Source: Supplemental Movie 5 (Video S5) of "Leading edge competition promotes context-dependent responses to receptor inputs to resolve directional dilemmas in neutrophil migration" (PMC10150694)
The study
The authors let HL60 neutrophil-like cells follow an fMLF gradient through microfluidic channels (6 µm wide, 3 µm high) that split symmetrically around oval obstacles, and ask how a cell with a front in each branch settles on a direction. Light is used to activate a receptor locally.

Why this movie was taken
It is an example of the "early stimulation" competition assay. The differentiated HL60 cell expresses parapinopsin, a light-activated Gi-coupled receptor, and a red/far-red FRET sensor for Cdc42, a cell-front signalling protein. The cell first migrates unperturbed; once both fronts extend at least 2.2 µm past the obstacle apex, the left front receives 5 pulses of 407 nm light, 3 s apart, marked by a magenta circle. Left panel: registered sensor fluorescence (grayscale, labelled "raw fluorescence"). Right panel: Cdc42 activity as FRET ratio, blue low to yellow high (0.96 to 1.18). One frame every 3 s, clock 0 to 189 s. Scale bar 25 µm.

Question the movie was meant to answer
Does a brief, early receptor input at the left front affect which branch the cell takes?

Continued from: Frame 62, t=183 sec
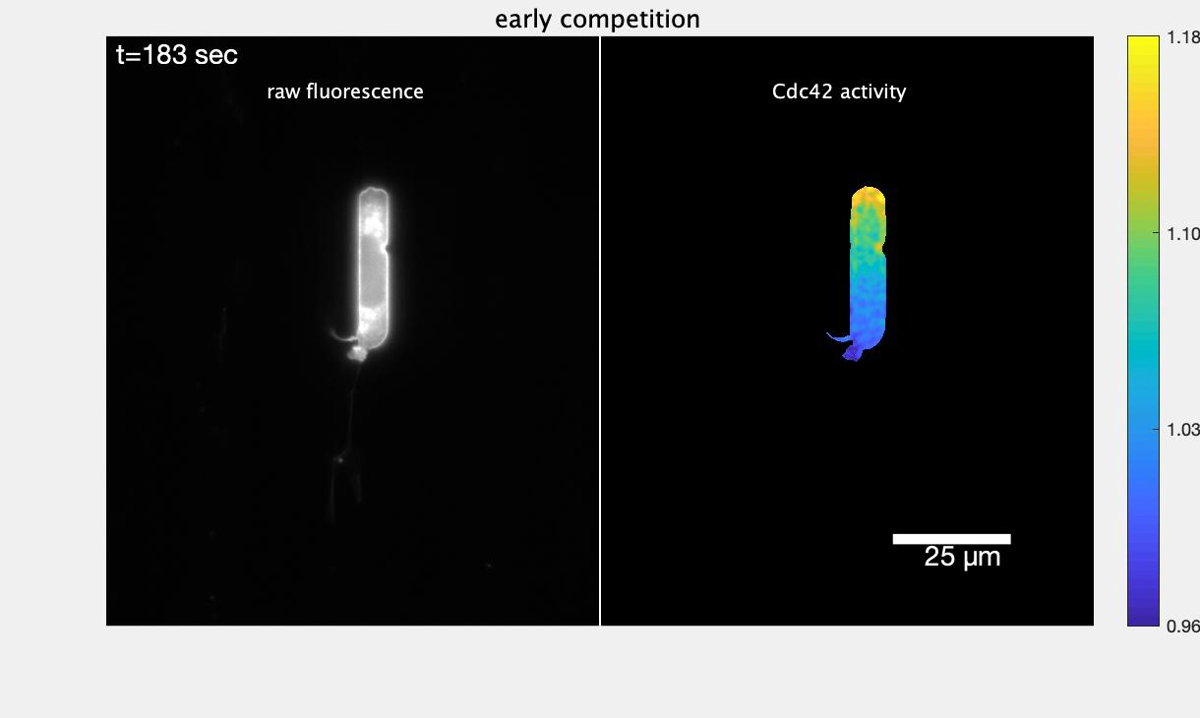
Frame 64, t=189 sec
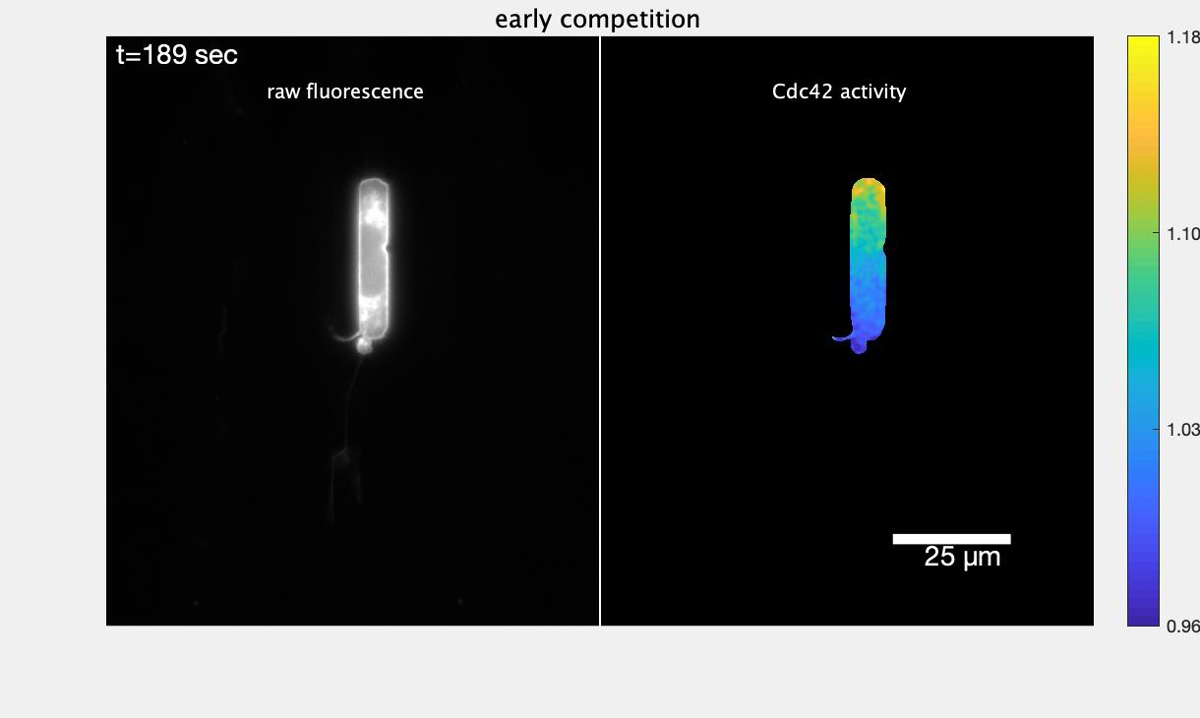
The cell ends the movie crawling through the right branch with front and rear still matched, much as it did before the fork. Both ends gain about 1.6 µm in 6 s (almost 0.3 µm/s), so its length holds near 38 µm. The rear knob becomes smaller and rounder, and fibres still trail without visibly holding the cell back, consistent with contraction keeping pace with protrusion.

Cdc42 activity stays polarized toward the tip, but it weakens and becomes patchy from 186 to 189 s while the edge keeps advancing, probably another brief fluctuation. The flank notch stays in place as the cell passes it and grows shallower. It began as a membrane fold, and the flank lay straight against the wall there before, so it is probably cortex held still against the wall while the fold smooths out.

Here, five early pulses gave the left front at most a transient advantage: it later lost its activity and was absorbed. Without repeats or an unstimulated comparison, this shows that early input can fail, not that it has no effect on branch choice.

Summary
A confined neutrophil-like cell moves by keeping one Cdc42-active front and a low-activity rear. At the fork it builds two fronts, then returns to one. From 0 to 36 s it crawls at about 0.4 µm/s with a single gradient. It fans out from 39 s and splits around the obstacle by 57 s. The left front surges from 57 s, and during the left pulses (60 to 72 s) its lead grows from about 1 to 3 µm while the right front's Cdc42 falls to a low at 75 s. Both are strongly active again by 87 s. From 87 to 96 s both fronts and the uropod nearly stop with Cdc42 high in both. The left then loses activity from 99 s and retracts as the right restarts. By 135 s the left arm is absorbed into the rear. The cell pauses until about 159 s with bleb-like lobes at both ends, then crawls on up the right branch to 189 s. Competition for shared components, tension and contractility probably help one front win, but none is imaged.

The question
The movie answers partly. In this cell, five early pulses to the left front did not decide the branch: the cell took the right one. The left front's growing lead and high tip activity during stimulation, with falling right activity, fit a brief Gi effect, but the left surge had begun by the first pulse. The signalling advantage was gone by 84 to 87 s, when right-front Cdc42 was at least as strong, although the left kept leading by almost 3 µm until 87 s. Frames at 99 to 111 s show the reversal, and 123 to 135 s the commitment. A short-lived input is expected: in related cells, Cdc42 responses to this receptor fade when the pulses stop [PMC8595684], and transient rear stimulation reversed 6% of HL60 cells against 47% with persistent light [PMC8595366]. In this study's companion assays, 226 of 304 cells turned left under continuous left stimulation and 79 of 105 under late stimulation, so timing and duration may matter. Whether early input shifts the odds needs many cells and unstimulated controls.

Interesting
1. Cdc42 activity and advance separate. Both fronts stall at 87 to 96 s while highly active, and the right pauses at 135 to 159 s with a high zone behind its tip. A continuously stimulated companion cell also slows in both arms just before one retracts. Tension or exhausted supply from the rear may limit growth. I am confident of the mismatch, not its cause. Image actin and a tension probe with the sensor.

2. Sensor-rich material leaves the midline for the right arm from 81 s, while the left still leads and about 18 s before the tips draw level, then moves up that arm. It may be internal membranes near the microtubule organizing centre, favouring or merely following the winner. In dendritic cells the position of this centre helps set the path [PMC7265309], and in a companion cell the microtubule focus ends in the winning arm. The timing is clear; identity and role are not. Label the nucleus, centrosome and Golgi across many cells, and test whether their position predicts choice.

3. The uropod nearly stops at about 90 s, before the left arm clearly retracts, and stays still until that arm is absorbed; bleb-like lobes then appear at both front (from 141 s) and rear (144 to 159 s). The losing arm may take over as the retracting rear, with pressure or slack membrane then released as blebs. I am fairly sure of the sequence and unsure of the mechanism. Image myosin and cortex, and inhibit myosin during retraction.

